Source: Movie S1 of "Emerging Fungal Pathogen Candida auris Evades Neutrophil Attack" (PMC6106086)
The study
The authors compare how neutrophils respond to C. auris and to the more common species Candida albicans, using human neutrophils in culture and a zebrafish larval infection model.

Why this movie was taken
It is the mixed-culture (competition) experiment. Neutrophils isolated from human donor blood were added to a well containing half C. albicans and half C. auris. Green: neutrophils loaded with calcein AM, a dye kept by viable cells and lost when they die. Red: C. albicans strain CA14 mCherry, expressing a red fluorescent protein. Blue: C. auris strain B11203, stained with calcofluor white before mixing. Single panel, time-lapse fluorescence on an inverted microscope, 37°C, 5% CO2. The caption gives one image per minute from 50 to 170 min of coculture, shown at 5 frames per s; the file has 146 frames, more than this implies, so exact times are uncertain. No clock or scale bar is visible in the first and last frames.

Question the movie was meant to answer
When both Candida species are present together, how do human neutrophils interact with each of them over time?

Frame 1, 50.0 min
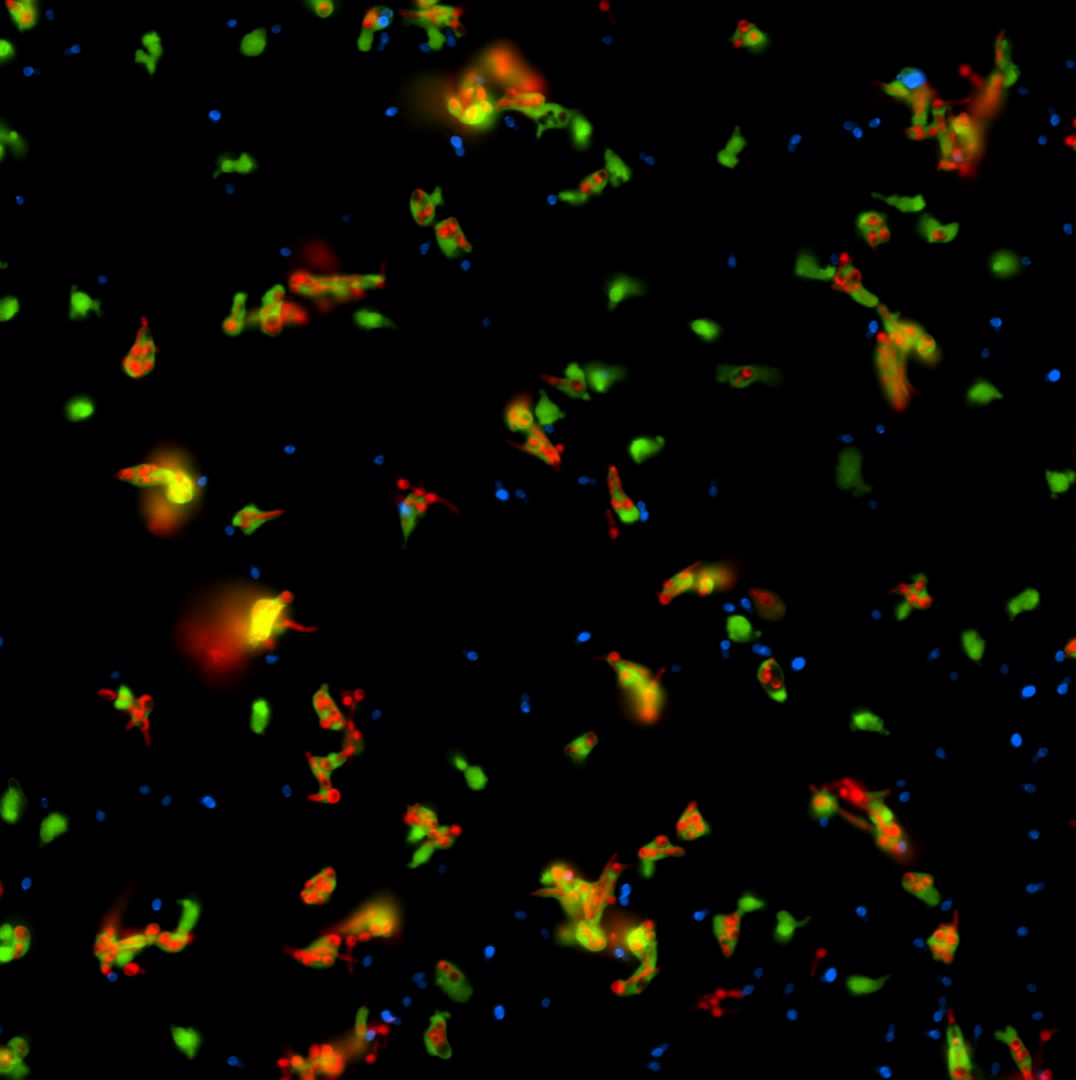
Human neutrophils are meeting two yeasts at once. In other work, neutrophils crawl toward fungi, bind wall β-glucan and opsonins through receptors such as Dectin-1 and CR3, engulf the cells, and kill them with oxidants and granule proteins; prey too large to swallow can provoke swarming or extracellular traps. Wall mannans can hide β-glucan, so two species in the same well may not be equally recognisable. The mixture tests whether neutrophils take both or favour one.

By 50 minutes the choice is already lopsided. Nearly all the mCherry-expressing C. albicans lies within or against neutrophils, several of which hold multiple round yeasts. Some C. albicans has begun filamentous growth, and germ tubes protrude from the cells holding them; neutrophils gather around these larger fungal clumps, which rise out of focus. C. auris remains mostly as scattered single or budding yeasts, often within a cell's length of a neutrophil, with only a few overlapping one. Many neutrophils carry no visible fungus, so lack of capacity probably does not explain the neglect. Most retain calcein and many are elongated or irregular, as viable, motile cells would be. Overlap alone cannot separate engulfment from attachment, and the first 50 minutes were not recorded here.

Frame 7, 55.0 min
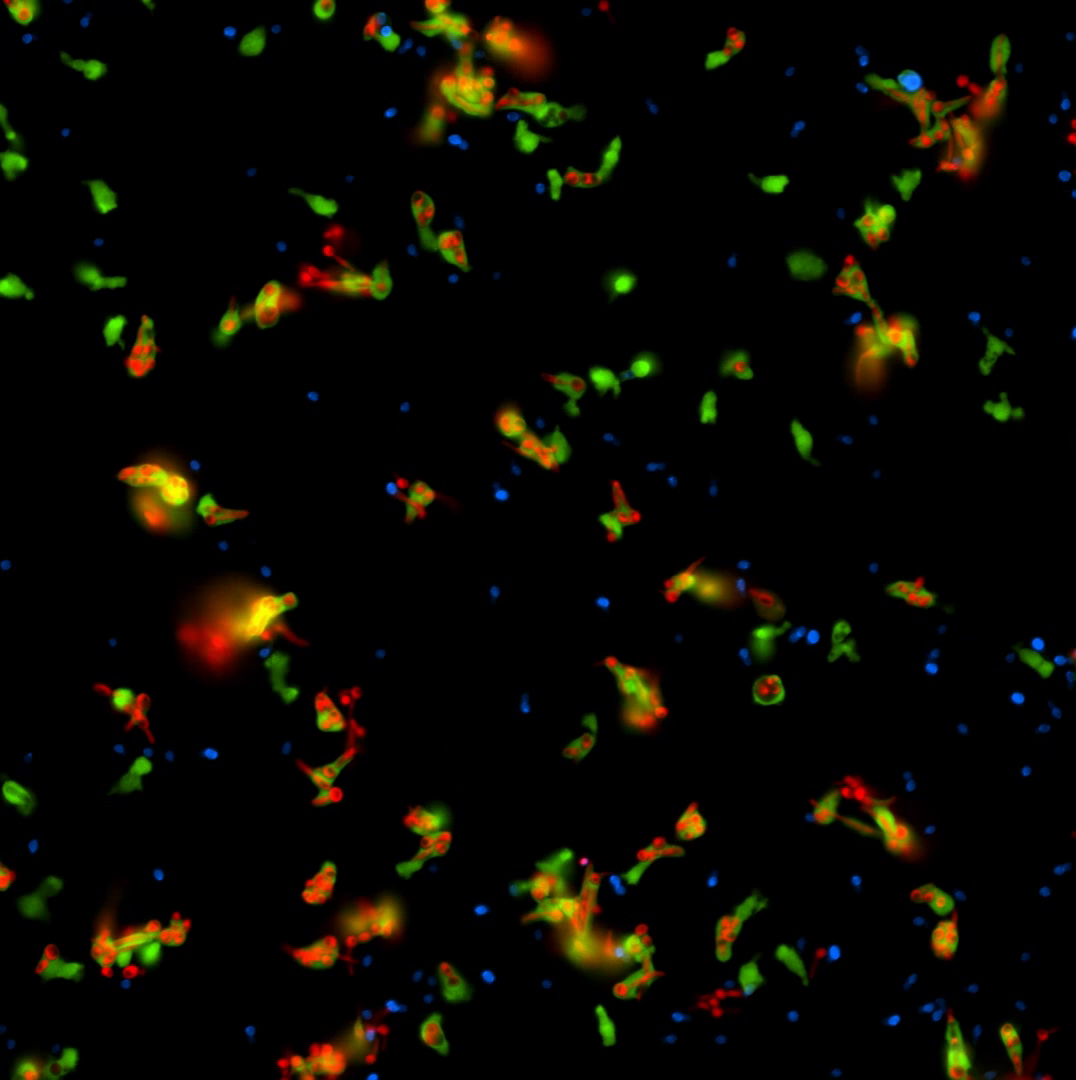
The neutrophils divide into roaming searchers and cells largely held in place by their catch. Several without visible fungus change shape and crawl; one travels more than two cell lengths, skirting a neighbour that carries a single C. albicans. Neutrophils loaded with C. albicans or pressed against filaments mostly stay put, probably through adhesion and the bulk of their prey. Two free neutrophils converge on one of these loaded cells: one remains over it while the other appears to move off, consistent with local recruitment, although a chance meeting is possible.

C. auris is touched but rarely held. A pair beside a C. albicans-loaded neutrophil drifts away, and a yeast that overlapped another neutrophil now lies alongside it, so that earlier overlap was probably not engulfment. Other loose C. auris shift in a similar direction, suggesting passive flow. Because searchers pass among these yeasts without visibly gathering them, weak recognition or binding seems likelier than lack of encounters. Calcein persists, so there is no sign of widespread neutrophil death.

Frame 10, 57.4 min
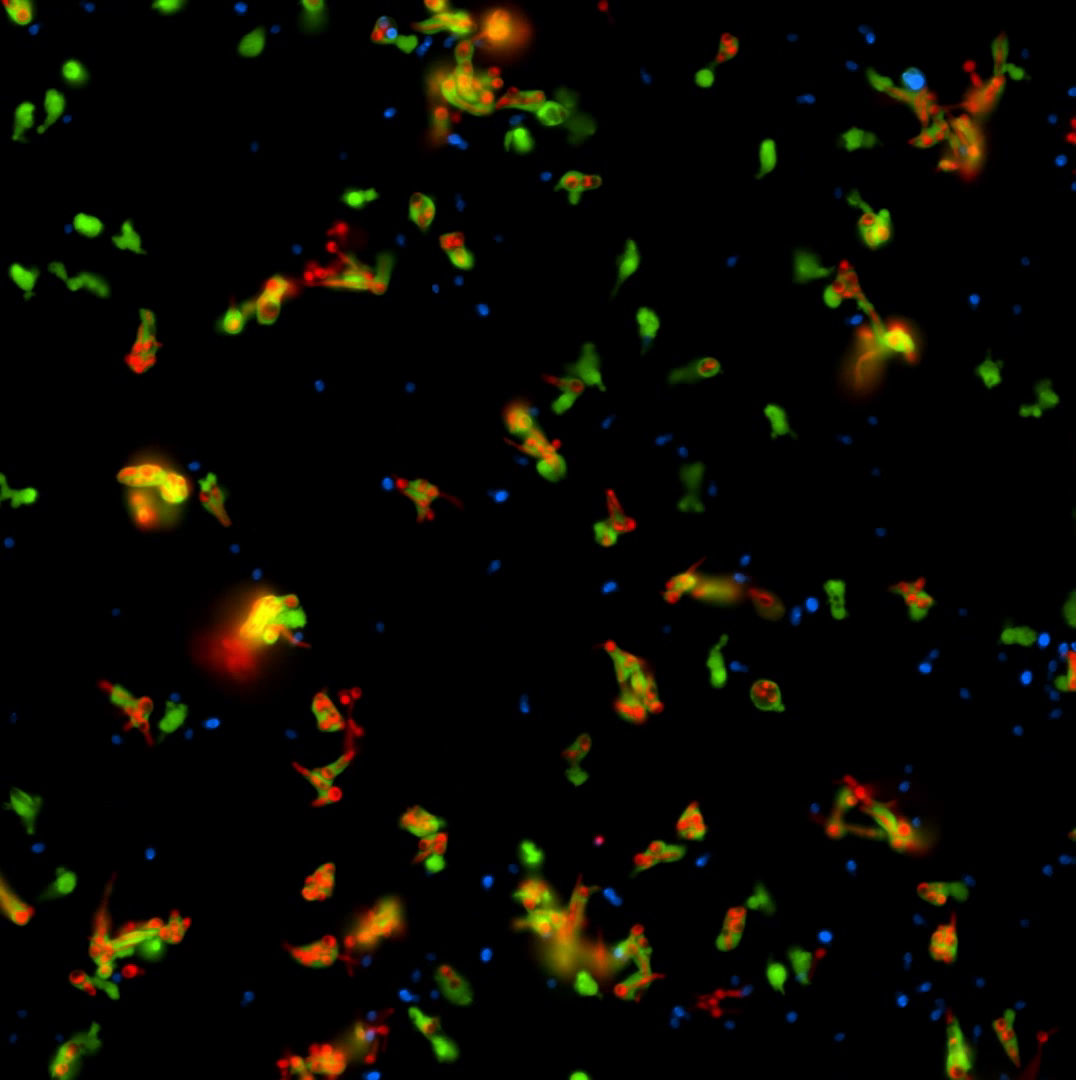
A searching neutrophil passes by C. auris and joins a filamentous C. albicans clump, the clearest choice between the two prey so far. The neutrophil crawls up to the clump within about a minute, spreads along it and shifts to its far side, still in contact. A C. auris yeast near its path ends up beside the filaments rather than clearly inside the neutrophil; the neutrophil probably pushed it aside or flow carried it. Stronger adhesion to C. albicans, attractants from the fungus, or signals from neutrophils already there (LTB4 in other swarms) could explain the stop. One arrival cannot separate these.

Engulfing a few yeasts does not disable migration: a neutrophil with one C. albicans elongates and travels about a cell length. Another carrying C. albicans seems to swap its calcein-filled lobe from one end to the other, consistent with repolarization, though a passing second neutrophil could look similar. Most loaded neutrophils keep their calcein and stay put.

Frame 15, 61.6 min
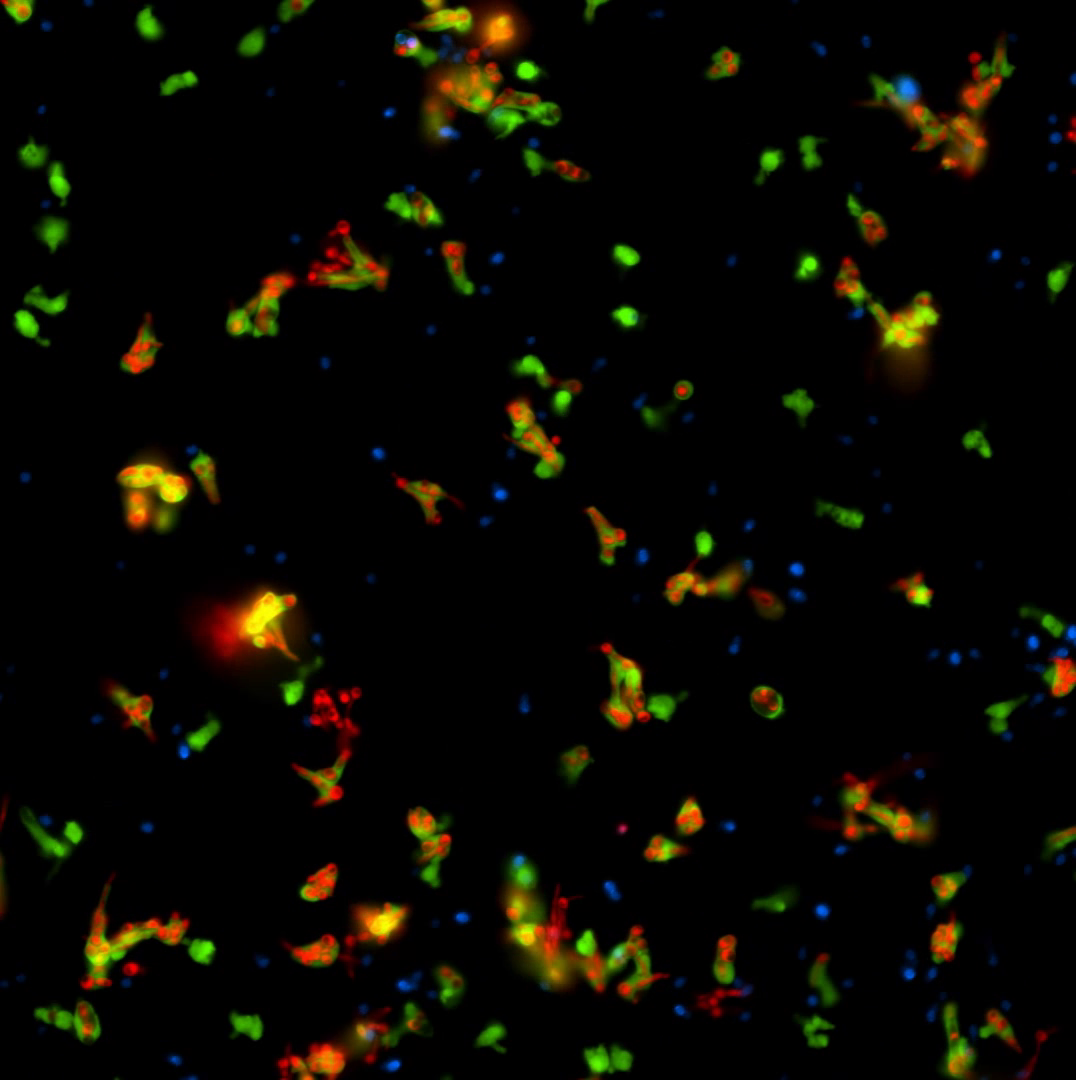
Searching neutrophils keep reaching C. albicans, but not all of them stay. One that had touched a C. auris yeast leaves it and crawls to a large C. albicans-loaded cluster. Another, already carrying C. albicans, joins a filamentous clump, so a meal does not stop further recruitment. Yet the neutrophil that had just spread over the raised filamentous clump slides along one of its filaments to the tip and comes off it by about 61 minutes, roughly four minutes after settling there. Attachment to filaments is therefore reversible even after spreading, perhaps because a filament gives a neutrophil nothing it can enclose. Repeated arrivals make chance less likely, although attraction to the fungus and signals from neutrophils there remain inseparable.

C. auris is not wholly ignored. One neutrophil bearing both species moves with its C. auris still attached or inside, and an otherwise unladen neutrophil keeps a calcofluor-positive spot over several minutes. Uptake or firm binding therefore probably occurs, but rarely.

One C. albicans-loaded neutrophil abruptly loses its calcein, leaving the yeasts clustered in place. Membrane rupture is the likely explanation, since no departing cell is evident; calcein loss cannot distinguish fungal damage from extracellular trap release or other lytic death. Most other loaded neutrophils stay viable.

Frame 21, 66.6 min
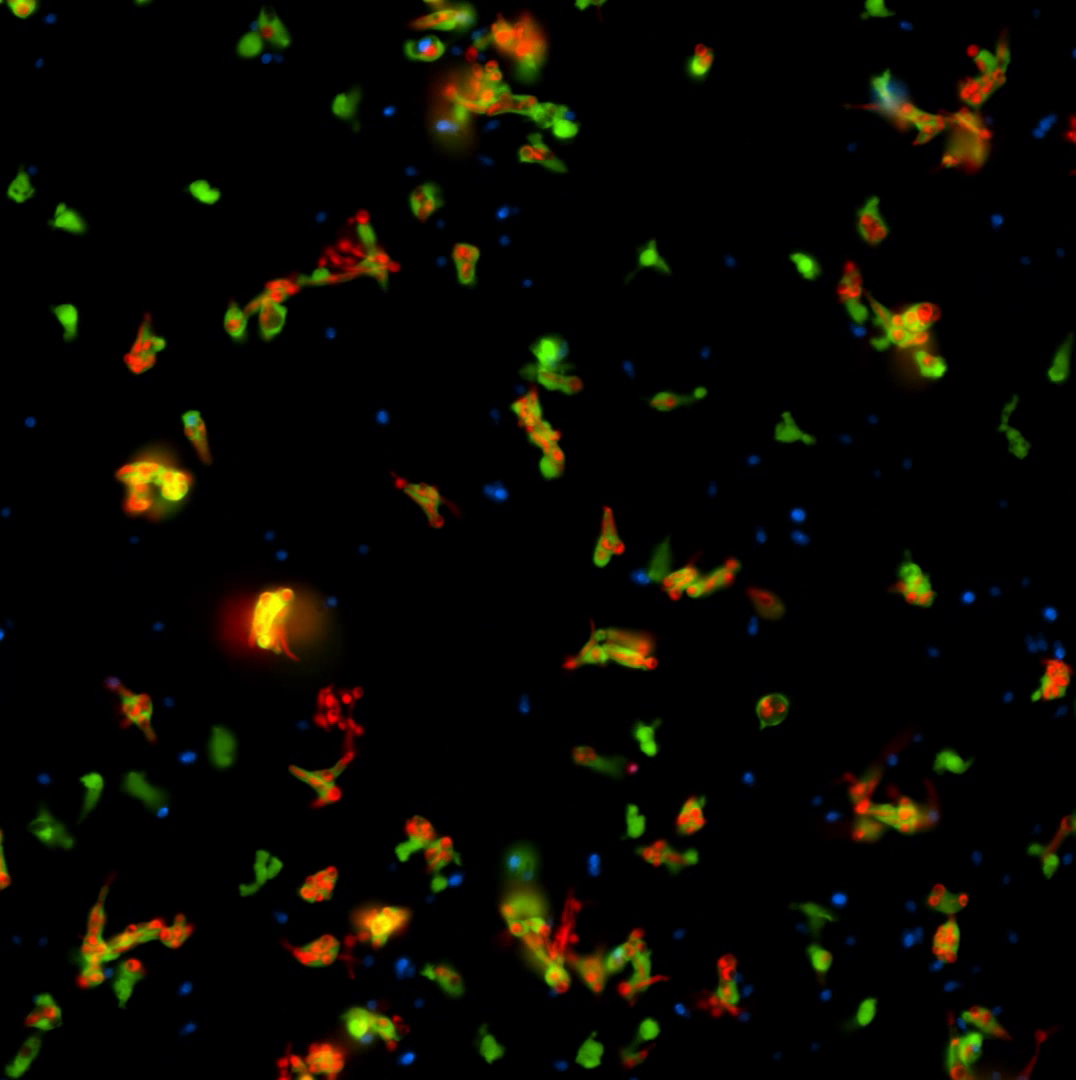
C. albicans-loaded neutrophils are moving and handling their prey, while free neutrophils still accumulate on that species. A searcher crawls several cell lengths to a small C. albicans cluster in about two and a half minutes and stays. Recruitment is reversible, though: the neutrophil that slid off a filament crawls well clear of its clump, and another helps surround a loaded cluster, then crawls off as that cluster swings through a wide angle. Neutrophil traction probably turned it. Elsewhere, a neutrophil shifts its calcein-filled body past its single yeast and extends on the other side, supporting repolarization with cargo aboard.

C. auris encounters have mixed outcomes. The neutrophil that left the filament comes close beside a C. auris yeast but does not gather it, and another abandons one it had touched. Yet a C. albicans-bearing neutrophil now overlaps a formerly adjacent C. auris and moves with it, and a calcein rim surrounds C. auris in another dual-carrying cell. Uptake is therefore possible, just inefficient. Calcein loss remains limited.

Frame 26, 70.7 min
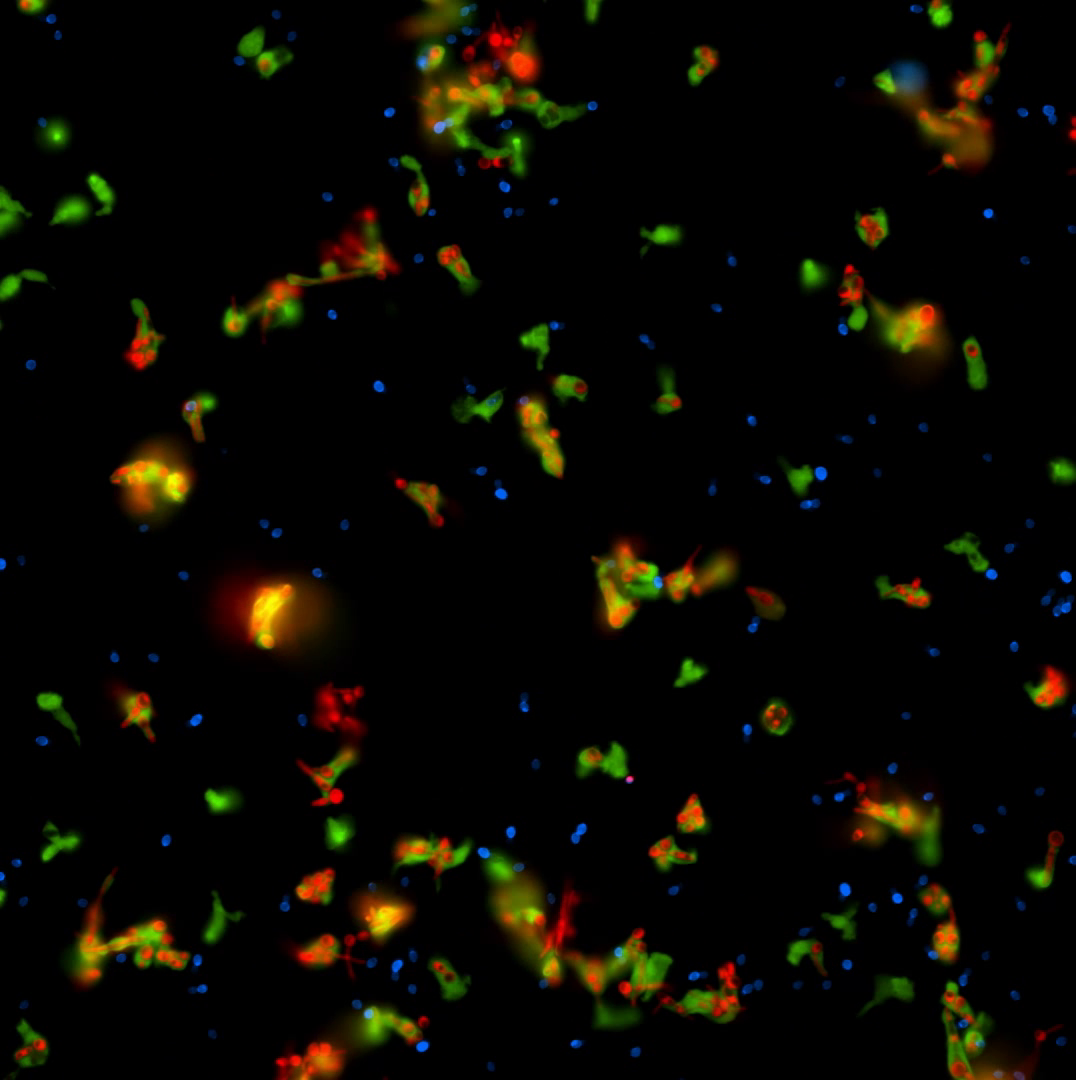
Neutrophils are consolidating around C. albicans, and some of the fungal clusters are being pulled together. Two loaded groups near mid-field become one as the larger swings upright until it meets the other, with free neutrophils working between them; traction from those cells probably does the pulling. Several searchers gather at another C. albicans aggregate, and one crawls to the edge of a filamentous clump. This resembles a small, local swarm, but no relay signal is measured. Contact is still not commitment: one stack partly disperses, with a C. albicans-carrying neutrophil moving away, and a searcher that touches a filamentous group lingers beside it without spreading over it.

C. auris stays mostly loose, even beside these busy clusters. Its yeasts look sharper because focus shifted, not because they multiplied. A C. auris that seemed to overlap a raised neutrophil now lies beside it, so overlap there was probably projection. A dual-carrying neutrophil keeps its C. auris, supporting rare uptake or firm binding. Calcein shows no new wave of death.

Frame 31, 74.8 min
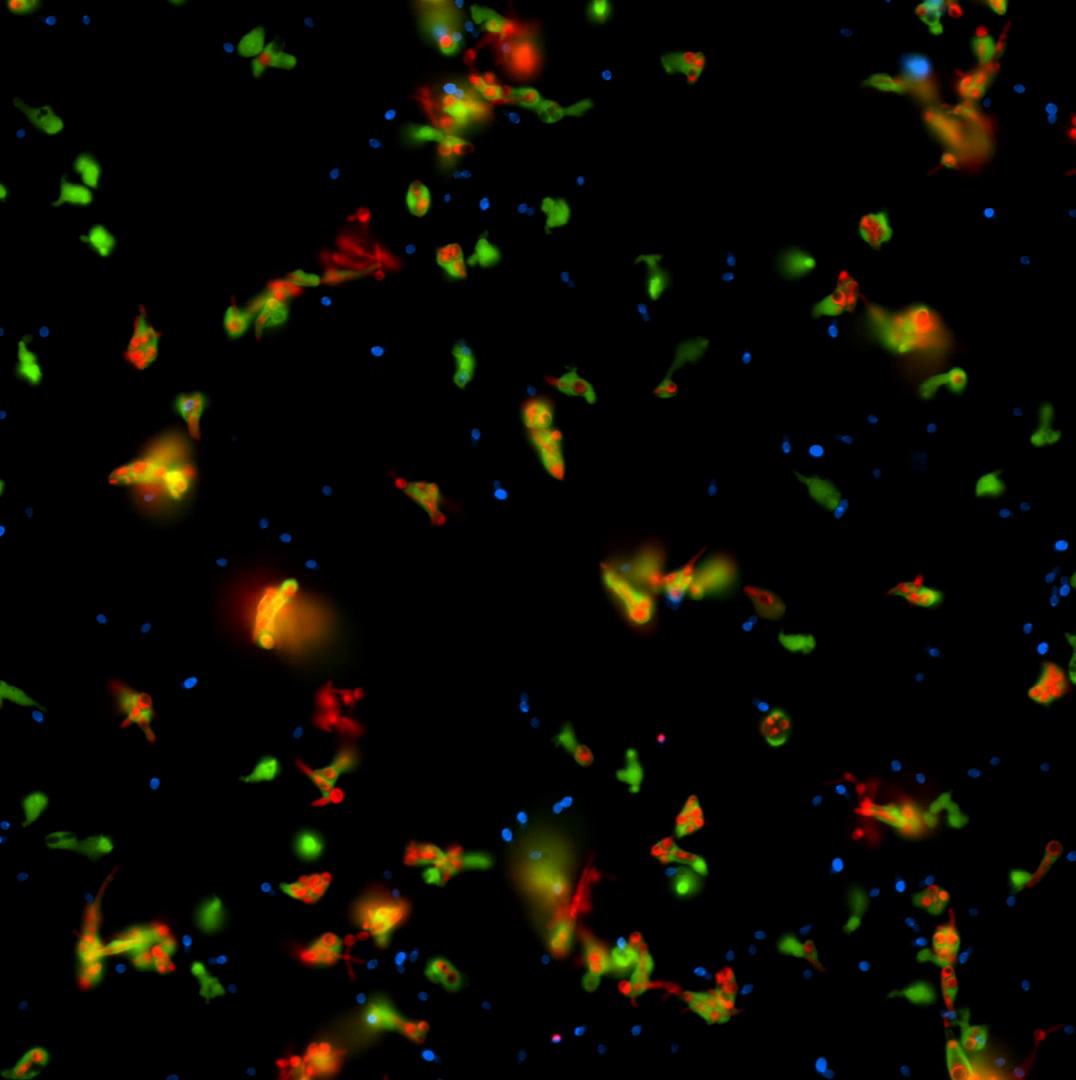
Neutrophils are rearranging around C. albicans rather than simply piling up on it. Near the foot of the field, a long neutrophil-fungus column swings and blurs at its free end, probably lifting off the substrate, while the mid-field cluster opens into a V. Two loaded groups elsewhere become linked by a string of C. albicans. Adhesive pulling probably drives these changes, with fluid motion possibly contributing. Commitment remains reversible: a neutrophil crawls away from the large upper clump, and an exposed C. albicans group stays uncovered despite a loaded neutrophil beside it.

Engagement again proves costly. The calcein stretched over one side of the filamentous group at upper left disappears between 70.7 and 71.5 min, leaving those fungi bare and in place. Lysis of a spread neutrophil is likely, since no cell is seen crawling off, and the neutrophil next to it keeps its calcein.

Cargo still does not prevent migration. One neutrophil stretches forward with its C. albicans trailing at the narrow rear, as expected when cargo lags behind a protruding front.

Many C. auris drift together in one direction, including yeasts far from any neutrophil, which strengthens the case for passive flow. One searcher touches a C. auris pair without clearly enclosing it, but the dual-carrying neutrophil keeps its C. auris.

